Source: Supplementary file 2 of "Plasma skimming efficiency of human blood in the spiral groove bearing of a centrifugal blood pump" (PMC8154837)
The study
The authors circulate donated human blood at 37 °C in a closed loop through a transparent, hydrodynamically levitated centrifugal pump (4000 rpm, 5 L/min). They film the narrow gap under the spinning impeller to measure plasma skimming, meaning a lower hematocrit (red cell volume fraction) in the bearing's ridge area than in the circuit.

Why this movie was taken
It is one of six movies at different circuit hematocrits (10 to 35%), set by adding phosphate buffered saline; this one is 30%. A high-speed camera with a zoom lens and attached xenon lamp views a single groove and ridge of the bottom bearing. The blood is unlabelled and the image is greyscale, a single view. Recording was at 15,000 frames/s with a 1/900,000 s shutter; playback speed, scale and any repeated frames are not stated. The frames carry no labels, so which region is ridge and which is groove is not marked.

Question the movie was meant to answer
At this circuit hematocrit, how much of the ridge area is occupied by red blood cells, and does this vary as the impeller rotates?

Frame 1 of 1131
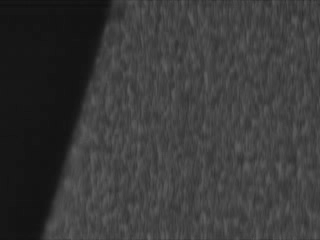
The system is human blood, diluted to 30% hematocrit, sheared in the thin film beneath a spinning impeller. Red cells are flexible, haemoglobin-filled discs about 8 µm across, suspended in plasma diluted with saline. In narrow channels, shear stretches them and drives them away from walls, leaving cell-poor fluid there, so a narrow side path can draw in more plasma than cells. The bearing may skim plasma in this way: the tight gap over the ridge would receive fewer cells than the deeper groove, which could spare cells from the harshest shear. The experiment asks how fully red cells occupy the ridge at this hematocrit, and whether that varies with rotation.

At this instant the presumed ridge film is crowded with cells: fine, unlabelled mottling fills it right up to the oblique boundary, with no broad clear plasma lane. The uniformly dark side is probably the groove, where deeper blood absorbs more light, so its darkness does not show an absence of cells. The grain is drawn out along one direction, consistent with cells stretched and aligned by shear, though travel during even this brief exposure could add to the streaks. Individual cells overlap too much to count, and one frame cannot establish skimming.

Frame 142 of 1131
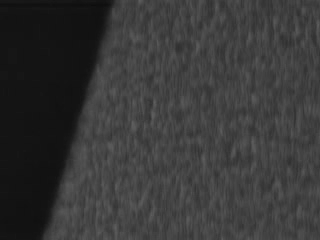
Red cells keep streaming across the presumed ridge, and how crowded they look swings twice. The film lightens to about frame 45, darkens to a dim, low-contrast state near 79, partly recovers by 115 and dims again by 140. The mottling is rearranged throughout, so a different population of cells probably fills the film at each moment, replaced too quickly for any one cell to be followed. The groove edge stays put, which fits a groove pattern on the stationary side of the bearing, with the impeller dragging blood past it.

The grain keeps the same elongated direction, as expected if shear continually aligns the cells. Near frame 69 a dark band with one fairly crisp edge cuts obliquely across the streaks, with cells visible inside it, and the crisp edge is gone at the next view; a shaded feature on the passing impeller or a stream of denser blood could do this. The slower swings could come from a change in gap, cell content or focus. No lasting plasma-rich lane opens beside the groove. Any skimming at this hematocrit is therefore partial, and measuring it requires comparison with the circuit hematocrit.

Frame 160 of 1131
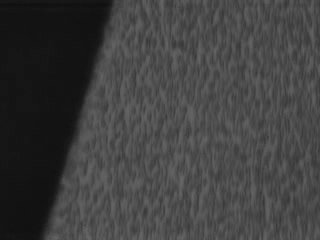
Light now passes more freely through the ridge film, and its red cells stand out better: over the second half of this interval the film brightens progressively, and the blurred mottling resolves into short, dark, aligned streaks with paler gaps between them. Each streak is probably one stretched cell or a few overlapping ones, and the gaps are plasma. The likeliest cause is a thinner film: as a slightly tilted impeller turns, its low side would squeeze the gap, leaving fewer stacked cells and less haemoglobin in the light path. A true fall in hematocrit would look similar, while sharper focus alone would not readily explain the brightening.

At 4000 rpm one revolution takes 15 ms, or 225 recorded frames; in this file it is spread over about 376 frames, so some recorded frames are probably shown more than once. This change therefore spans about a twentieth of a turn, under 1 ms, and should recur each turn if rotation drives it. Cells still reach the groove edge. A dark, rounded patch beside it appears only briefly, perhaps a cell cluster or white cell swept past.

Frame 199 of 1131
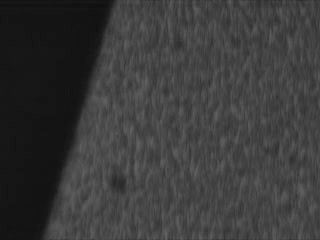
The ridge film passes through a very clear phase and then returns to a denser-looking state. Through the first half of the interval, light passes freely and red cells show as distinct, aligned streaks separated by plasma gaps. The film then darkens steadily and the streaks blur, as expected if the gap widens and more cells overlap in the light path. The reversal favours a passing change in gap over lasting cell depletion, although a brief dip in hematocrit or a focus shift could contribute. The whole interval is about a tenth of a turn (1.6 ms); rotation is a plausible driver, but recurrence is still needed to show it.

Cells reach the groove edge throughout, and no clear plasma lane opens. A dark, rounded patch several streaks wide appears at the end, possibly a white cell or cell cluster. One faint spot farther from the groove keeps reappearing in place while cells stream past. It sits at the same place in companion movies, even where the groove edge has shifted in view, so it is an optical blemish and not part of the blood.

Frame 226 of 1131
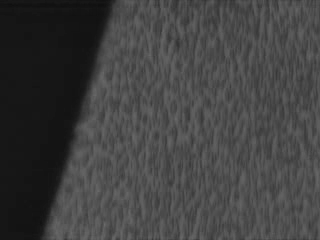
The ridge film enters another clear phase, so the change in how red cells overlap repeats. For about the first half of the interval the film stays dim and blurred. It then lightens, and by the end stretched cells again stand out as narrow, aligned streaks with paler plasma between them. Thinning of the gap remains the likeliest cause, though lower hematocrit or a shift in focus could contribute.

The last clear phase was centred some 50 frames ago and this one may not have peaked, yet that spacing is already far less than the roughly 376 file frames in a full turn. A simple once-per-turn tilt cannot alone explain this; several gap variations per turn, or impeller vibration, might.

Cells still reach the groove edge, so no plasma lane forms. The dark, rounded patch vanishes, and a similar one appears briefly nearby, probably another passing cluster or white cell. The faint fixed spot persists while cells stream past, as an optical blemish should.

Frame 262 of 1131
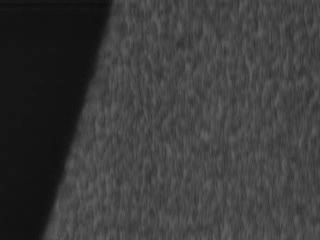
Red cells in the ridge film complete another cycle from clear to crowded-looking. The film is clearest about a third of the way through, when stretched cells stand apart as crisp, aligned streaks with plasma between them. It then dims, and by the end the streaks have merged into fine, low-contrast mottling scattered with small pale gaps. A widening gap would do this by stacking more cells in the light path, and a second reversal argues against progressive cell loss. The two clear phases lie roughly 60 frames apart, about a sixth of a turn, so several variations per revolution remain plausible.

The lamp is attached to the lens, so light probably returns off the impeller, and uneven reflection from its underside could mimic part of this change. In the companion movie at 10% hematocrit, however, single red cells can be seen crowding in and thinning out with rotation while the bare plasma background changes only by a few percent, so reflection is probably a minor part.

Cells still crowd the groove edge. A dark, rounded patch far from it is quickly swept away, while the fixed spot stays.

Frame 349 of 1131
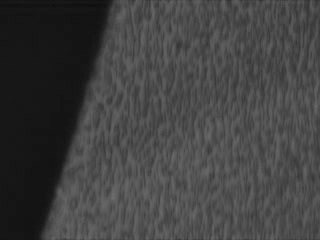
The ridge film thins out optically twice more, so the change in red cell overlap now looks regular. The film starts crowded and blurred, and aligned streaks emerge about a third of the way through. They partly fade, and by the end stretched cells again stand out with pale plasma between them, more sharply than in the intervening clear phase. Counting earlier ones, clear phases recur roughly every 60 frames. That is about six per turn, which favours a feature repeated around the impeller, periodically narrowing the gap, over simple tilt; impeller vibration also remains possible.

Near frame 315 a dark band, slanted roughly parallel to the groove, sweeps across the film within a few frames, with aligned cells still visible in it. It could be a shaded feature on the impeller or a stream of denser blood.

Even at its clearest, the film holds cells right across, so any skimming stays partial. Beside the groove, some cells now look shorter and less uniformly aligned than those farther in, perhaps because flow changes direction or shear weakens where the film meets the deeper channel. The fixed spot persists.

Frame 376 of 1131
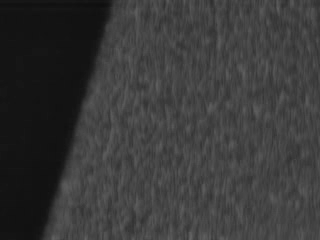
The ridge film goes from its clear phase back to a crowded-looking one. Stretched red cells stay distinct, with pale plasma between them, for most of the interval, dulling only a little. The film then darkens abruptly over the last half dozen frames, about a quarter of a millisecond, and by the end their streaks have blurred into low-contrast mottling. So sharp a step suggests a distinct feature of the turning impeller changing the film, more than a slow drift in the blood. A widening gap that stacks more cells in the light path remains the likeliest cause.

The blurring is unlikely to mean that cells round up. Red cells released from deformation are known to need on the order of 100 ms to recover their shape (PMC5324053), and the remaining grain keeps its direction. More overlapping cells in the light path is the likelier explanation.

Cells still reach the groove edge without a plasma lane, so the dimming alone does not show a change in hematocrit.

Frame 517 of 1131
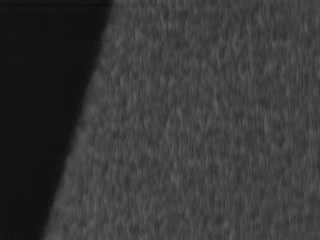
Stretched red cells keep filling the ridge film while its optical density rises and falls through two more cycles. Aligned streaks with pale plasma between them sharpen about a third of the way through, merge into very dim, low-contrast mottling near frame 457, sharpen less strongly near 489, and are dulled once more by the end. The return to similar states argues against a progressive loss of cells.

The film is now repeating itself. One turn is about 376 file frames, and that far back it was clear near 43, dimmest near 79, clear more weakly near 115 and dull by 140: the same sequence with the same relative strengths. Even the oblique dark band seen near frame 69 returns near 445. The swings are therefore locked to impeller rotation, with clear phases of unequal strength about six times per turn, and free vibration or random passage of denser blood cannot explain them.

Cells still reach the groove edge without a lasting plasma lane, so any skimming remains partial.

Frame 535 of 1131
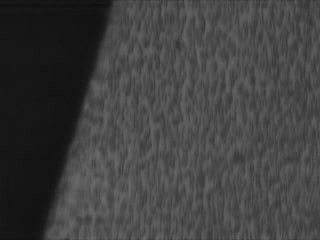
Red cells in the ridge film separate optically again as another clear phase develops. The film starts dim and mottled, changes little at first, then lightens steadily over the second half. By the end, narrow, aligned streaks stand out with paler plasma between them. A thinning gap, with fewer cells stacked in the light path, remains the likeliest cause. The film brightened in the same way, by the same amount, between frames 141 and 159, one turn of about 376 frames ago, so this is the same impeller angle coming round again and not irregular vibration. The phase may not have peaked yet.

Beside the groove, part of the film is now paler, and some dark marks there are short or lie across the main grain. Cells may be tumbling or turning where flow meets the deeper channel, and slightly fewer may lie there, but cells still reach the edge. A compact dark body near the groove appears only briefly, perhaps a white cell or cluster swept past.

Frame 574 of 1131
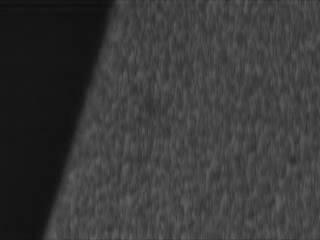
Red cells in the ridge film pass through the peak of the clear phase and return to a crowded-looking state. Stretched cells stand out best from about a fifth to a little over half of the way through, as narrow, aligned streaks with pale plasma between them; the film then dims steadily over roughly 15 to 20 frames, leaving fine, low-contrast mottling. Cells stacking more deeply in a widening gap remains the likeliest cause.

This phase lies about 60 frames after the previous one, a sixth of a turn, and is much stronger. The strong, long clear phase near frame 175 came one turn earlier, so it marks the same part of the impeller's rotation, where the film over the ridge lets most light through.

The paler patch beside the groove fills again with aligned cells, so the local thinning or disordered turning there was transient. A diffuse dark patch appears at the end, perhaps overlapping cells. No plasma lane persists.

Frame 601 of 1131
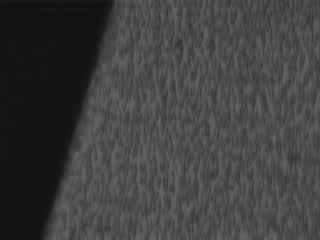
Red cells in the ridge film separate optically once more as the film recovers from its crowded-looking phase. It starts dim and mottled, lightens only a little through most of the interval, then brightens more quickly over the last several frames, and by the end stretched cells stand out as narrow, aligned streaks with paler plasma between them. Thinning of the gap, with fewer cells stacked in the light path, remains the likeliest cause. The film followed nearly the same course one turn earlier, from about frame 199 to 225, which fits a moving gap tied to the impeller rather than a sudden slug of dilute blood. The peak may not have passed.

The diffuse dark patch is gone within a few frames, consistent with overlapping cells swept onward. Streaks beside the groove look softer at the end, but image compression blurs detail there, so this is not evidence of a plasma lane.

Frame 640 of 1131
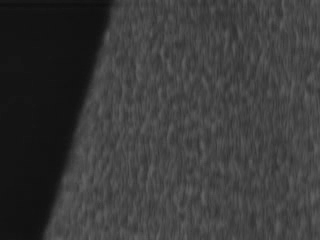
Red cells in the ridge film complete another swing from clear to crowded-looking. The film peaks about a third of the way through, when stretched cells stand out as long, aligned streaks with pale plasma between them. It then dims over some 20 frames into fine, low-contrast mottling. The peak falls roughly 63 frames after the last, a sixth of a turn, and about 376 frames after the clear phase near 237, so it belongs to the pattern that the impeller repeats each turn. A gap that widens and narrows with impeller angle would do this.

A compact, very dark body several streaks wide appears near frame 621. A similar one lies slightly farther from the groove near 627, while the film between these views shows neither. They are therefore two bodies swept through, perhaps white cells or cell clusters, not one creeping along the stationary wall.

Aligned cells beside the groove return within six frames, so their softness in the last note was indeed compression, not plasma skimming. No clear lane opens.

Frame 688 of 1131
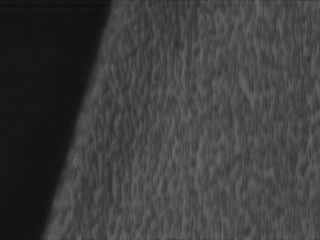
Red cells in the ridge film separate optically again, but only partly, and this time the film does not end up uniform. It stays dim and mottled for about the first third of the interval, then lightens as narrow, aligned streaks emerge with paler plasma between them, less distinctly than in the last clear phase. This weaker phase sits where one of similar strength came a turn earlier, near frames 295 to 311, so the unequal strengths belong to the impeller's rotation.

New at the end is a broad, darker band running roughly alongside the groove and set slightly back from its edge, while the film farther in is brighter. It is absent just before, and stretched cells remain visible within it. A similar slanted band crossed near frame 315, about one turn ago, so a shaded feature on the moving impeller is likelier than a denser stream of cells. A compact dark body, perhaps a white cell or cluster, appears far from the groove near frame 685 and is gone at the next view.

The narrow paler strip between band and groove still contains streaks, so it is not evidence of a plasma lane.

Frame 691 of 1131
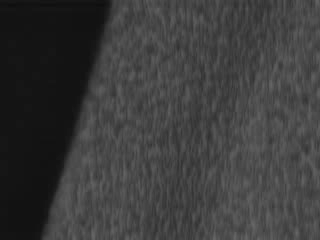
The darker band in the ridge film sweeps on with the impeller: within about two frames it lies much farther from the groove, still slanted roughly parallel to the edge, and the film it left has lightened. Nothing on the stationary ridge moves this way, and the band near frame 315 made the same sweep one turn earlier. The companion movie at 10% hematocrit shows a band of the same form at the matching impeller angle with almost no red cells in the film, so the band is shading on the impeller, seen through the film, and not a stream of denser blood. Its true direction is uncertain, because a slanted band carried along the cell streaks would also seem to shift sideways.

Stretched red cells fill the film on both sides of the band and within it, keeping their alignment, although their streaks look finer and lower in contrast. Compression contributes to that softening. Cells still reach the groove edge, so the band's passage opens no plasma lane.

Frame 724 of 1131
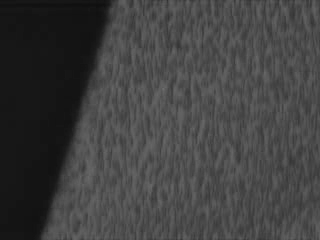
Red cells in the ridge film lose the passing band within six frames, then go through a fairly uniform crowded-looking phase before separating optically again. The film stays dim and finely mottled until about two thirds of the way through. It then lightens, and by the end stretched cells stand out as aligned streaks with paler plasma between them, most clearly on the groove side. A thinning gap remains the likeliest cause; the peak may not have passed.

The band's quick exit fits a feature swept through by the impeller. It came about 376 frames after the band near 315, which is one full turn, as a mark fixed to the impeller should.

Two compact dark bodies appear briefly beside the groove near frame 701, probably white cells or cell clusters, and are gone within five frames; another lies farther in near 721. The faint fixed spot outlasts them, as an optical blemish should. Cells still reach the groove edge, so no plasma lane forms.

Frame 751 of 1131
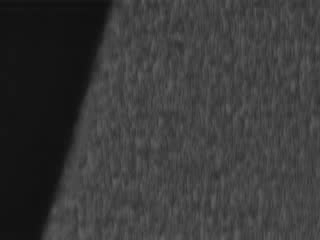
Red cells in the ridge film pass through the peak of another clear phase and return to a crowded-looking state. Stretched cells stand out best in the first third, as narrow, aligned streaks with pale plasma between them, and stay fairly distinct until near frame 745. The film then darkens abruptly over the last few frames, leaving fine, low-contrast mottling, though compression exaggerates the final loss of detail. The same peak and the same abrupt fall came one turn earlier, near frames 353 and 373, so the spacing between clear phases is uneven but repeats with the impeller. A widening gap that stacks more cells in the light path remains the likeliest cause.

Midway, two compact dark bodies appear and are gone within five frames, probably passing white cells or cell clusters. A diffuse darker zone then crosses mid-film and soon fades; it is too faint to identify with the earlier band. The fixed spot stays put throughout. Cells still reach the groove edge, so no plasma lane opens as the film changes.

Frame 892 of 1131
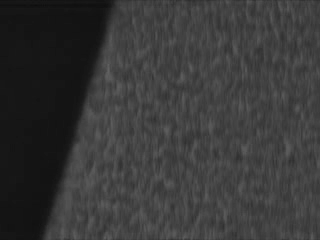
Red cells in the ridge film go through about two more swings between distinct and crowded-looking. Aligned streaks with pale plasma between them stand out near frames 798 and 869, about 70 frames apart, with the film at its dimmest near 831. By the end they have merged into dim mottling, with shorter, less uniform marks in mid-film. One turn earlier the film was clear near 419 and 489 and dimmest near 457, so the rhythm continues in step with the impeller, without progressive cell loss; deeper stacking of cells in a wider gap is the likeliest reason for the dimming.

Near frame 821 a dark band crosses the film, and its sharp edge is gone at the next view. It cuts obliquely across the cell streaks, with one fairly crisp edge and cells visible within it. The same band came near 445 and near 69, about 376 frames apart, so it is a feature of the impeller that returns once per turn. It is distinct from the band near 689, which slants along the groove.

Compact dark bodies, perhaps white cells or clusters, appear repeatedly, each for only a frame or two, including near 785, 837 and 869. Cells still reach the groove edge, with no plasma lane.

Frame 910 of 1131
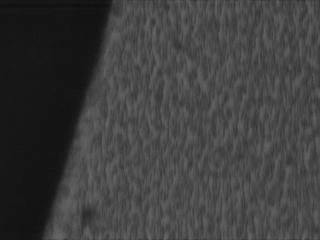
Red cells in the ridge film separate optically again as the film leaves its crowded-looking phase. The film stays dim and mottled for about the first half of the interval, then lightens. By the end, stretched cells stand out as narrow, aligned streaks with paler plasma between them. Thinning of the gap remains the likeliest cause. The film brightened the same way near frames 525 to 535 and near 150 to 159, one and two turns of about 376 frames ago, so it is entering the part of the rotation that has twice given a strong clear phase. This one may not have peaked.

A compact dark body beside the groove appears near frame 898 and is gone three frames later. A softer one lies farther along the groove at the end; it is absent from the views between, so it is probably a second white cell or cluster. The narrow paler strip at the groove edge has little detail, but compression could cause that, so it is weak evidence for a plasma layer.

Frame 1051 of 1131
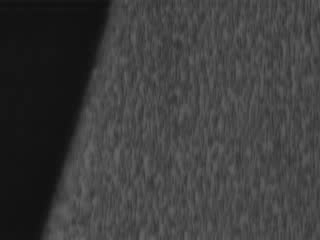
Red cells in the ridge film go through two strong clear phases. They separate into sharp streaks near frame 933, with pale plasma between them, blur by 957, separate clearly again near 981 to 999, and look crowded from about 1005, dimmest near 1021; by 1051 the film has lightened only slightly. The pair of strong phases, about 62 frames apart, repeats those near 549 and 613 and near 175 and 237, each one turn of about 376 frames apart. The swings are thus locked to impeller rotation, probably as the gap narrows and widens.

In both clear phases, cells lie right up to the groove edge, so the featureless strip in the last note was not a lasting plasma layer. Some cells there look shorter and rounder than the aligned streaks farther in, again suggesting weaker shear or turning where the film meets the groove.

The dark body beside the groove is gone by 933, while the fixed spot remains. Neither of the two dark bands seen earlier is due in this interval, and neither appears.

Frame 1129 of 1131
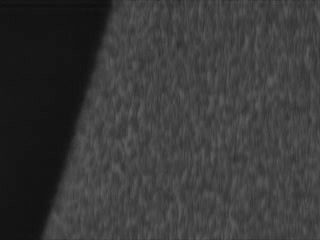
Red cells in the ridge film go through one more swing and still fill it as the movie ends. The film is dim and mottled near frame 1077, separates into narrow, aligned streaks with pale plasma between them near 1103, largely keeps them until about 1123, then darkens abruptly. The same fall came near 747 and 373, so it marks one angle of the impeller, probably where the gap widens.

A dark band crosses mid-film near 1064 and is gone by 1077, with stretched cells still aligned inside it. It comes about 376 frames after the similar band near 689, which came as long after the one near 315. One mark on the impeller has returned once per turn, and the movie spans three turns, about 45 ms.

Compact dark bodies, perhaps white cells or clusters, appear singly near 1061, 1075, 1077 and 1095, each gone by the next view or two. Cells reach the groove edge throughout, so any skimming at 30% is partial, and its size needs a measured ridge hematocrit.

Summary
Red cells cross the bearing film between pump housing and spinning impeller as a crowded, sheared suspension. Their aligned streaks fit shear stretching, although travel during the exposure may add length. Over 1131 file frames, cells fill the presumed ridge up to the groove edge, and no lasting plasma lane opens.

What changes is how separately the cells appear, and the impeller sets the rhythm. The whole pattern repeats every 376 file frames or so, and the film is strongly clear near frames 175 and 237, 549 and 613, and 925 and 987, and darkest near 79, 457 and 831. At 4000 rpm and 15,000 frames/s a turn is 225 recorded frames, so 376 is best read as one turn with some frames repeated; the movie then spans three turns, about 45 ms. Within each turn about six clear phases of unequal strength follow one another roughly every 63 frames (2.5 ms). Two dark bands also return once per turn (69, 445, 821 and 315, 689, 1065). Both appear at matching angles in the 10% movie, one of them over almost cell-free film, so they are marks on the impeller. Mean brightness is the same in all three turns, so the ridge shows no progressive cell loss.

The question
Apparent occupancy does vary as the impeller rotates, and reproducibly. Red cells spread across the whole ridge in crowded frames (79, 457, 831) and clear ones (175, 549, 925) alike. Overlap prevents counting, so no percentage can be read off here. Earlier work at up to 35% hematocrit is cited as finding an occupancy ratio close to 1 (PMC11345322), which fits.

The companion movie at 10% explains what the swings probably report. Single cells there cover only about 3 to 4% of the ridge at the angles where this film is brightest and about 40% where it is darkest, while the plasma background changes by only a few percent. The same brightness profile appears at 10, 20, 25, 30 and 35%, with relative swings that grow with hematocrit. The swings therefore mainly report how much red cell material lies over the ridge, with reflection a minor part. A narrowing gap that both holds and admits fewer cells is the likeliest cause, but the gap was not measured. The absence of a cell-free lane rules out near-complete skimming at 30%; partial skimming needs a ridge hematocrit to compare with 30%.

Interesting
First, skimming may be pulsatile within a turn. At 10% the ridge nearly empties and refills several times per revolution, so a turn-averaged efficiency would hide angles at which cells enter the high-shear film. In a related bearing, skimming at 1% hematocrit is reported as 93% at a 21 µm gap and 78% at 23 µm (PMC11345322), so small gap changes could suffice. Shape recovery takes on the order of 100 ms (PMC5324053), far longer than these swings, so cells probably stay stretched. My confidence is high for the rhythm, moderate for cell content, low for the gap. Gap sensing synchronised with filming would test it; what repeats six times per turn, perhaps vanes or magnets, is a guess.

Second, some cells beside the groove look shorter and less aligned (near 349, 535 and 933). They may tumble where flow turns into the deeper channel, which could matter for cell damage. My confidence is low, since the difference is small and compression softens that zone. Sharper imaging with velocity mapping would test it.

Third, compact dark bodies flash past many times, each for about one view (for example 199, 621, 627, 721, 1061 and 1077). They are rounded and about three times as wide as a stretched red cell. Similar bodies cross the sparse 10% film, so chance overlap of red cells is an unlikely explanation; white cells or tight clusters both fit. If so, skimming does not exclude large bodies from the ridge. My confidence in their identity is low to moderate; nuclear staining or white-cell-depleted blood would settle it.

